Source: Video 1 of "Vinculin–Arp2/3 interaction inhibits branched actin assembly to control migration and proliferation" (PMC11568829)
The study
Vinculin is a protein of cell adhesions. The linker between its head and tail carries a binding site for Arp2/3, the complex that nucleates branched actin. The authors use MCF10A cells (immortalized, not transformed) to ask what this interaction does in protrusion, migration, cell-cell junctions and proliferation.

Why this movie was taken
It compares single-cell migration in three panels. Left, MCF10A: parental cells. Middle, Linker: cells stably expressing the GFP-tagged vinculin linker (amino acids 811–881). Right, Linker P878A: the same fragment with a point mutation reported earlier to impair Arp2/3 binding. Cells were plated sparsely on fibronectin-coated slides one day before imaging. The images are phase contrast, with no fluorescence shown; red lines are cell tracks. Frames are 5 min apart and the printed clock runs from 0 to 445 min. Scale bar 10 µm according to the caption.

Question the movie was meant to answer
Does expressing the vinculin linker, intact or mutated, change the shape, edge behaviour or movement of single cells, and if so how?

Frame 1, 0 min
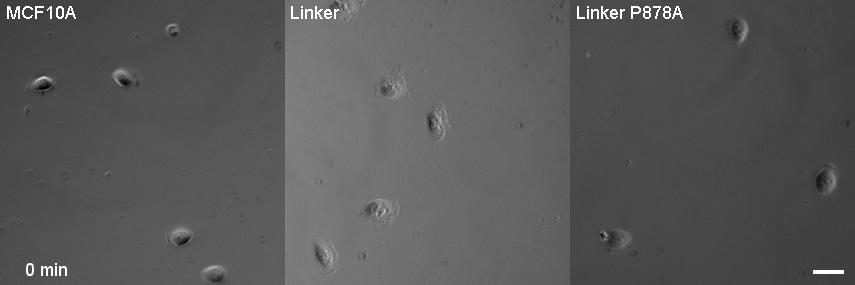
Each MCF10A cell here crawls alone on fibronectin, so its movement depends on its own actin and adhesions rather than on neighbours. In migrating epithelial cells generally, Rac activates WAVE, which switches on Arp2/3. The branched actin it nucleates pushes out a lamellipodium, while integrins grip fibronectin and vinculin couples them to actin as myosin pulls the rear forward. Vinculin's linker can bind Arp2/3, but the expressed fragment lacks the head and tail that anchor vinculin to talin and actin. It could therefore act on Arp2/3 away from adhesions, either occupying it or altering its activity. P878A tests whether any effect needs normal Arp2/3 binding.

All three populations are attached and sparse, and no tracks have been drawn yet. The parental cells are compact and smooth-edged, with bright phase rims suggesting thick, modestly spread bodies. The linker cells already look flatter, with irregular, folded margins that probably reflect broader lamellipodia or ruffles. The three P878A cells have smoother oval or fan-like outlines, closer to the parental ones, though one has a small refractile body at its edge. With so few cells, and a brighter background in the linker panel, this difference is provisional; one frame cannot show protrusion dynamics, speed or persistence.

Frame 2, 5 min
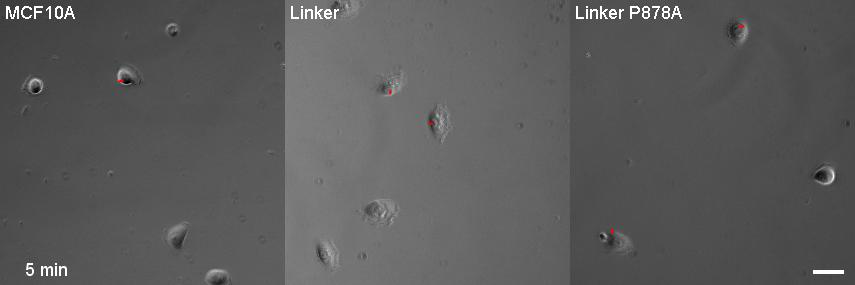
Parental and P878A cells are switching between spread and contracted states within a single 5-min interval, while the linker cells stay flat. One P878A cell pulls in from a broad oval to a compact teardrop with a bright rim, and a parental cell rounds up similarly. Actomyosin contraction with partial loss of adhesion is the likely cause, although entry into mitosis could also round a cell this fast. Other cells do the opposite: a lower parental cell flattens into a fan and the tracked one extends a thin margin, probably a lamellipodium, while the P878A cell beside the refractile body spreads thinner.

The linker cells rearrange their folded edges but none rounds up, consistent with sustained protrusion or steadier adhesion. The compact parental shape noted at the start is therefore partly a momentary state, so outline alone is a weak basis for comparison. The first track segments are too short to compare speed or persistence.

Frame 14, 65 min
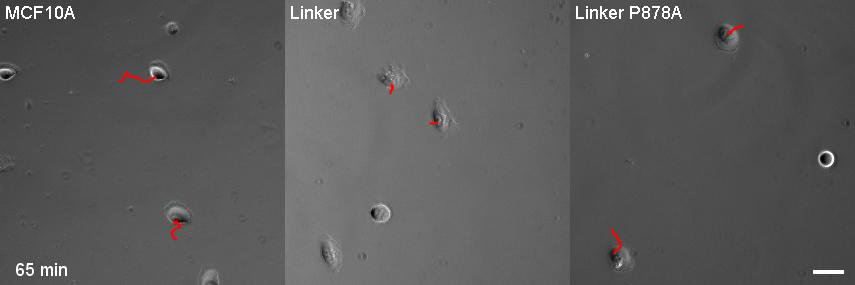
Parental cells are translocating, while tracked linker cells remodel their edges and only creep. The upper parental cell travels more than its own length behind a thin margin, its compact body following, so protrusion, adhesion and rear retraction are probably well coupled; the lower one meanders. Both tracked linker cells stay broad and ruffled and shift only about a quarter to a third of a cell length in the hour. Each goes one way, though, and the central cell's ruffled margin stays on the same side with the body following. Their actin is therefore active and polarised but gives slow travel, perhaps because adhesions turn over or the rear releases slowly. Tracked P878A cells keep smoother edges and move an intermediate distance, hinting that the linker effect depends on normal Arp2/3 binding, though only two cells per condition are tracked.

An untracked linker cell shrinks and then rounds, so its flat state is not fixed. The P878A cell that contracted earlier re-spreads, elongates and then becomes a bright sphere. Both may be entering mitosis; daughters would confirm it, whereas re-spreading as single cells would favour contraction.

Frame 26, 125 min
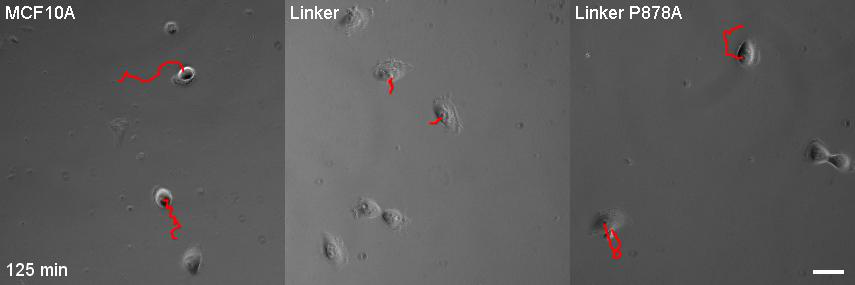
Both rounded cells were in mitosis. The linker sphere is furrowed by 80 min and the P878A sphere is two bodies by 85 min, so neither fragment blocked cytokinesis here. MCF10A cells also complete cytokinesis when Arp2/3 is inhibited (PMC6796858), so this says little about Arp2/3 activity. The daughters then re-spread, as cells generally do when integrin adhesions and protrusion resume after division. The linker pair is already flat at 85 min and later ruffled. The P878A pair, cleaved up to 5 min later, is still round at 90 min and puts out thin fans by 95–100 min. Linker daughters may spread slightly faster, but a lag of 5–10 min from one division each is barely resolved. The P878A daughters stay joined by a thinning bridge, probably awaiting abscission.

Tracked linker cells keep reshaping broad, ruffled margins while creeping on in their earlier directions. In the central one, front and body advance in step, so protrusion becomes slow but steady travel. Parental cells keep advancing. P878A cells now cover ground much like parental cells, closer than the intermediate movement noted earlier, but they turn sharply: one reverses, and the other broadens its thin margin on a new side before its body follows, suggesting a re-aimed lamellipodium. This strengthens the case for Arp2/3 binding, still from two cells each.

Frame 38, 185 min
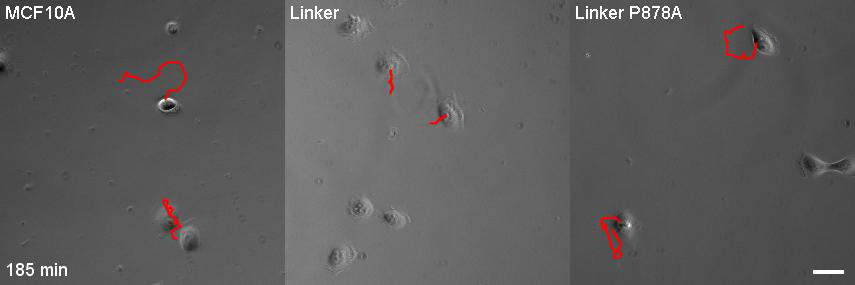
Parental cells can steer and reverse as well as advance. The upper one curves smoothly by more than a body length, its compact body staying behind a thin margin. The lower one flattens by 135 min, then doubles back along its own path while its neighbour approaches, and the two touch or overlap from about 165 min, when its drawn track stops. Its movement is therefore no longer purely single-cell, and sharp turning is not peculiar to P878A.

Linker cells keep broad, folded margins yet barely extend their tracks, so low displacement has now lasted three hours. They have not turned either. The central cell's ruffled edge stays on one side and its body keeps pace with it, so its front is stable; the slow step is probably adhesion turnover or release of the rear. P878A cells keep re-aiming: one arcs behind a broad fan, the other swings back toward its opposite side. They travel less than the upper parental cell but more than linker cells, consistent with partial dependence on Arp2/3 binding.

The P878A daughters spread apart but remain joined about 100 min after division, so abscission is probably still incomplete.

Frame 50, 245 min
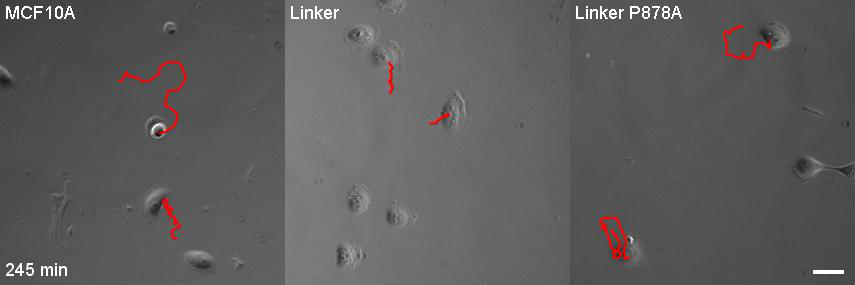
After their encounter, the two lower parental cells separate and move apart. From 190 min the neighbour is drawn out along the line between the cells with its sharper end pointing away; by 205 min a gap has opened, and it then travels well away while the tracked cell shifts modestly the other way. This resembles contact inhibition of locomotion, in which touching cells suppress protrusion at the contact and repolarise, though chance crossing is possible. The upper parental cell shows steering clearly: a thin margin spreads on a new side by 225 min, and the compact body follows.

Linker cells keep broad, folded edges and creep on without turning. The upper one meets an untracked neighbour and its drawn track stops growing by 240 min, so it is no longer isolated. In the central cell, front and body still advance together, a small fraction of a cell length this hour, so ruffling feeds slow, one-way travel rather than none. P878A cells continue to re-aim: the lower reverses again, the upper advances slightly behind a fan, making the contrast with linker modest this hour.

The P878A daughters remain joined by a longer, thinner bridge about 160 min after division.

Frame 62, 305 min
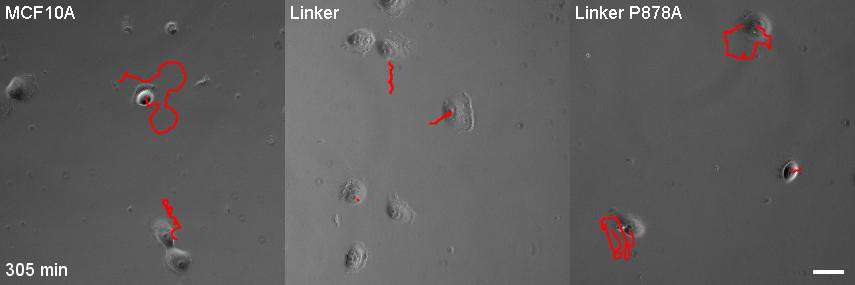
The P878A daughters have finally separated: their bridge persists to 285 min and is gone by 290 min, about 205 min after division. The visible daughter snaps from a drawn-out shape into a compact, bright-rimmed oval, probably elastic recoil once the tensioned bridge gave way. This fits abscission, or a bridge pulled apart by the daughters; in HeLa cells a taut bridge delays abscission (PMC9730121), which could explain the long wait. The first linker pair shows a much fainter thread, visible around 255–285 min and also gone by 290 min, so final separation takes about as long there.

The linker contrast sharpens. The central tracked linker cell pushes a broad ruffled sheet well beyond its body by 305 min, its front now outrunning the body while its track barely lengthens. Protrusion itself is therefore not what limits it; body advance or rear release probably is. The upper parental cell instead converts protrusion into travel: it loops back almost to its own path, spreads a thin margin on a new side by 285 min, and its body follows. Both early-tracked P878A cells double back again, so they move but persist poorly.

The lower parental pair converges and touches again by 300–305 min, so their earlier repulsion, if contact inhibition, was temporary.

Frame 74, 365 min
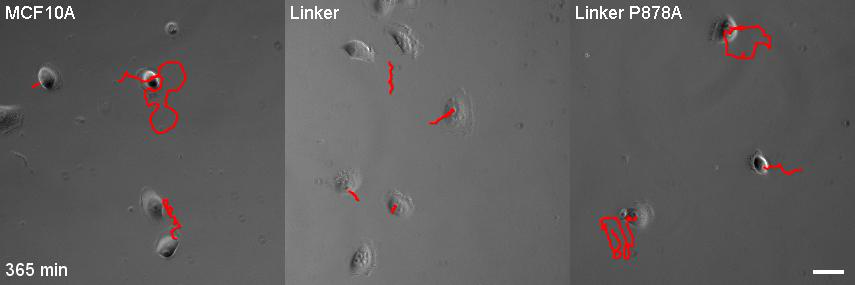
The freed P878A daughter has begun persistent migration. It advances about one and a half body lengths, mostly in one direction, alternating between near-round and elongated, bright-rimmed shapes behind a narrow ruffled margin, so efficient travel does not need a broad lamellipodium. Adhesion and rear release are probably cycling in step, perhaps after recovery from division. The upper P878A cell crosses its own loop, most rapidly after 325 min; the lower barely shifts behind its fan.

The central linker cell holds its broad sheet at the limit it reached by about 300 min; ruffles redraw the edge while the body creeps only slightly toward it. The front is therefore held rather than lost, and slow body advance or rear release seems limiting. The two newly tracked linker cells are the daughters of the first division, and they creep less than a body length. The upper linker cell stays against its neighbour until about 355 min, then parts from it and moves on; the neighbour draws in as they separate, so its contraction may have broken the contact.

The upper parental cell re-crosses its path. The lower parental pair parts by 315 min and stays apart. Another parental cell pulls away from a flatter neighbour: a taut trailing strand joins them from about 325 to 345 min and is gone by 350 min, when the cell draws in and crawls on. Whether they were sisters or had met is not shown.

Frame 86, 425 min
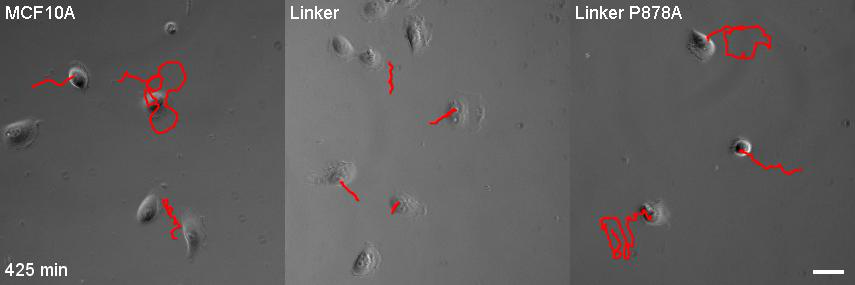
A second linker cell completes division. The upper tracked cell's former neighbour rounds up by 375 min, is two small daughters by 385 min, and both are flat by 390 min. The earlier linker pair also flattened within about 5 min of furrowing, whereas the P878A pair took about 10–15 min to spread fans. This slightly strengthens the idea that linker daughters rebuild adhesion and protrusion quickly, but it rests on only three divisions and differences of one or two frames.

The central linker cell throws its sheet farther than before between about 395 and 420 min, while its body stays nearly stationary, so extension outruns translocation; by 425 min the edge begins to draw back. One daughter of the first linker division, to its lower left, does creep, slowly and in one direction. In contrast, a newly tracked parental cell advances over a body length behind a thin, shifting margin.

P878A cells now move more directionally: the upper leaves its loop, the lower follows its fan, and the compact daughter keeps going. Their poor persistence was therefore not fixed.

The lower parental pair touches from about 380 to 400 min and separates by 405 min, again consistent with transient contact repulsion.

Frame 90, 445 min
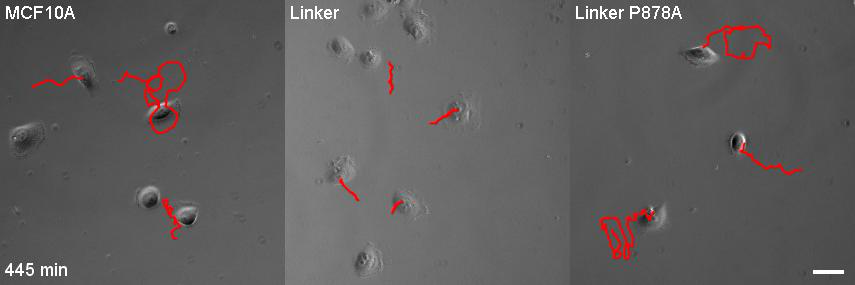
The upper parental cell shows protrusion turning into travel. Its thin sheet spreads first (430 min), then the compact body shifts into that space and broadens into a crescent across the direction of movement by 440 min, probably because adhesions under the sheet hold while myosin draws the body forward. The two lower parental cells stay apart and end compact; contraction is likely, but the movie stops too soon to exclude mitotic entry.

In the central linker cell, the wide sheet instead draws back into a rounded fan while the body hardly moves. The upper P878A cell reshapes from teardrop to spindle and shifts slightly; the others gain little.

Overall, linker cells here stay broad, ruffled and slow unless dividing and seldom turn, whereas P878A cells look and move more like parental cells, fast and often re-aiming. This suggests the effect needs normal Arp2/3 binding. Persistent ruffling and steady direction argue against simple Arp2/3 blockade, which leaves MCF10A cells poorly spread and poorly persistent (PMC4072770); misplaced or unbalanced activity is my guess, from few cells.

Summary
A crawling MCF10A cell makes branched actin with Arp2/3 to push a lamellipodium forward, grips fibronectin through integrins, and uses myosin to bring the body and rear along. Parental cells ran this cycle with frequent re-aiming: the upper one spread a thin sheet on a new side, moved into it, and looped back across its path (225–365 min). Linker cells stayed broad and ruffled and crept, on average at about a third of parental speed, but seldom turned. In the central one, front and body advanced together on one side until about 285 min; the front then ran ahead, held its position (305–385 min), pushed farther and drew back (395–445 min). P878A cells had smoother, fan-like or compact outlines and moved at near-parental speed; they reversed or looped, especially until about 305 min, then moved more directionally. Division proceeded in both expressing populations (80–85 min in each; again in linker at 385 min). The P878A daughters' bridge and a fainter thread between the first linker daughters were both last seen at 285 min and gone by 290 min.

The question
Partly. The intact linker goes with broader, persistently ruffled edges (0, 65, 245 and 445 min) and slow tracks that keep one direction for hours; parental and P878A cells have smoother edges and longer, often looping tracks (245, 365 and 445 min). So the linker probably raises protrusion and keeps direction longer in time while lowering speed here, and the mutation largely removes this, implicating normal Arp2/3 binding. Simple Arp2/3 blockade fits poorly: Arp2/3 inhibition makes MCF10A cells spread badly and lose persistence (PMC4072770), whereas more ARPC1B, a subunit of the complexes that build lamellipodia, increases lamellipodia and persistence (PMC6796858). One possibility is that the fragment competes with endogenous vinculin and frees Arp2/3 from local restraint, but no actin or Arp2/3 is shown. Persistence is the weaker conclusion: over equal path lengths linker tracks are no straighter than the others, and some late parental and P878A tracks are also straight. Few cells, unequal track lengths, contacts (two tracks stop when cells touch) and unknown expression levels limit the answer.

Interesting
1. The central linker cell's front runs ahead of a barely moving body late in the movie (285–385 and 395–445 min), after hours of advancing in step with it. Branched actin may outpace adhesion maturation or myosin-driven rear release. The uncoupling is moderately clear in this cell; the cause is a guess. Kymographs with paxillin and myosin light-chain markers, plus traction force microscopy, would test it.

2. Linker daughters flatten within about 5 min of furrowing (by 85 and 390 min), whereas the P878A pair takes about 10–15 min to spread fans (95–100 min). Freed Arp2/3 could speed rebuilding of adhesions and lamellipodia. Confidence is low, from three divisions, differences of one or two frames and no parental division. Timing many divisions at one-minute intervals, with and without CK-666, would test it.

3. The lower parental pair repeatedly touches and parts (165–205, 300–315 and 380–405 min), while the upper linker cell stays against a neighbour for about two hours (235–355 min) and parts as that neighbour draws in before division. The parental behaviour could be contact inhibition of locomotion with junctions too brief to hold; the linker cells' slowness alone could prolong contact. One pair of each proves little. Two-cell collisions on fibronectin stripes, with E-cadherin imaging and a Rac biosensor, would test it.

